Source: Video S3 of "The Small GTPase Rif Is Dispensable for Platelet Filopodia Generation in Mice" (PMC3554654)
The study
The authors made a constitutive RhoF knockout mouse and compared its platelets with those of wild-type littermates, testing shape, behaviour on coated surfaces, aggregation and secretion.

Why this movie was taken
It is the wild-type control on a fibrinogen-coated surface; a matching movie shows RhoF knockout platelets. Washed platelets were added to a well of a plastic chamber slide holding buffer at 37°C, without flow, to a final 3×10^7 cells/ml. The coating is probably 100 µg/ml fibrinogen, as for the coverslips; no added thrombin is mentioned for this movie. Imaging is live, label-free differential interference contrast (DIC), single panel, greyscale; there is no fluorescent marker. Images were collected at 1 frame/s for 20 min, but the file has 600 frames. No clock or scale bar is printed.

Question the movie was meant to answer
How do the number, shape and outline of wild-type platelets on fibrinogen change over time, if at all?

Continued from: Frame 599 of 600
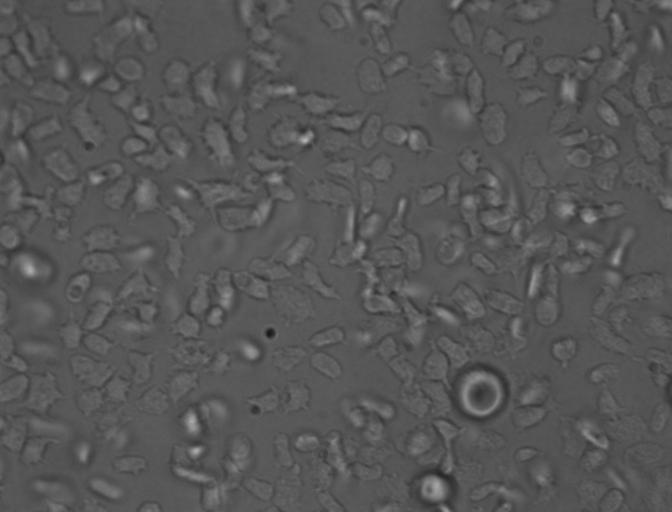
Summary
Wild-type platelets sink through still buffer, attach to fibrinogen and remodel individually. From other work, αIIbβ3 binding signals through Src and Syk to rebuild actin, and released ADP and thromboxane amplify this. The movie shows the cell behaviour, not these molecules. At frame 1 most platelets are compact ovals or rods, still free, with perhaps one attached. By frames 65–67 a dozen or more hold their places with angular outlines and short processes, while free discs tumble; one small clump has also landed as a unit by about 34. Between about 67 and 227 some spiky cells fill in to become faint, ragged sheets, probably as lamellipodial actin extends between filopodia. New arrivals continue, so by 377 the surface carries many small contacts, and by 599 it is densely occupied. Filopodia appear, shorten or disappear in different cells throughout, and spreading stays partial and asynchronous, as also reported for human platelets on fibrinogen without thrombin (PMC7281675). If the file spans the stated 20 minutes evenly, a frame is about 2 s, putting frames 67, 201 and 377 near 2, 7 and 13 minutes; this timing is uncertain.

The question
The movie answers partly. Attached wild-type platelets clearly increase in number, from almost none at frame 1 to a dozen or more at 67, several dozen at 201 and a crowded field at 377 and 599. The share of the field holding persistent cell texture rises from about 1% at frame 7 to 5% at 67, 23% at 201, 42% at 377 and 52% near the end, roughly twice as fast before 377 as after; lingering red cells are included, so it is only an index of cover. Shape changes from smooth discs to angular, waisted or partly spread cells, best seen at 67 and 201. Outlines gain short projections or slender filopodia, but these are often transient and some cells stay smooth, so no uniform endpoint is reached at 599. Exact counts, spread area and filopodia per cell are limited by overlap, defocus, drift and uncertain timing. The matching RhoF knockout movie shows similar spiky, partly spread cells and about 50% cover at the end, but one movie of each cannot exclude a small difference. A later review by the knockout's authors reports that Rif is not essential for platelet filopodia (PMC4357237).

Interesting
1. Two settled platelets keep a smooth outline while neighbours become angular: a round disc in the upper left from about 335 to 599, and an oval left of the lower red cell from 128 to 599 with only brief small points. They may have bound without enough signalling to dismantle the marginal coil. The persistence is clear; the cause is a guess. Test with live tubulin and calcium reporters, and add ADP or thrombin.

2. A stretched platelet with two swollen ends, below the lower red cell, swings around one end from about 413 until about 500, then lies still as a flat dumbbell by 557. A single contact may give the free end time to bind. I am fairly confident of the swing, less of the second bond. Interference reflection or TIRF microscopy would map the contacts.

3. Platelets crowd without building an obvious mound, yet some seem to arrive already joined: about five sink together in frames 14–34, and the jagged central group holds its arrangement at 335–350 while still partly blurred. Clumping may begin in suspension, while scarce soluble fibrinogen limits recruitment onto attached cells. I am moderately sure of the joint sinking, less of the cause, since DIC shows height poorly. Compare freshly resuspended platelets with and without apyrase or added fibrinogen, and measure height by confocal imaging.

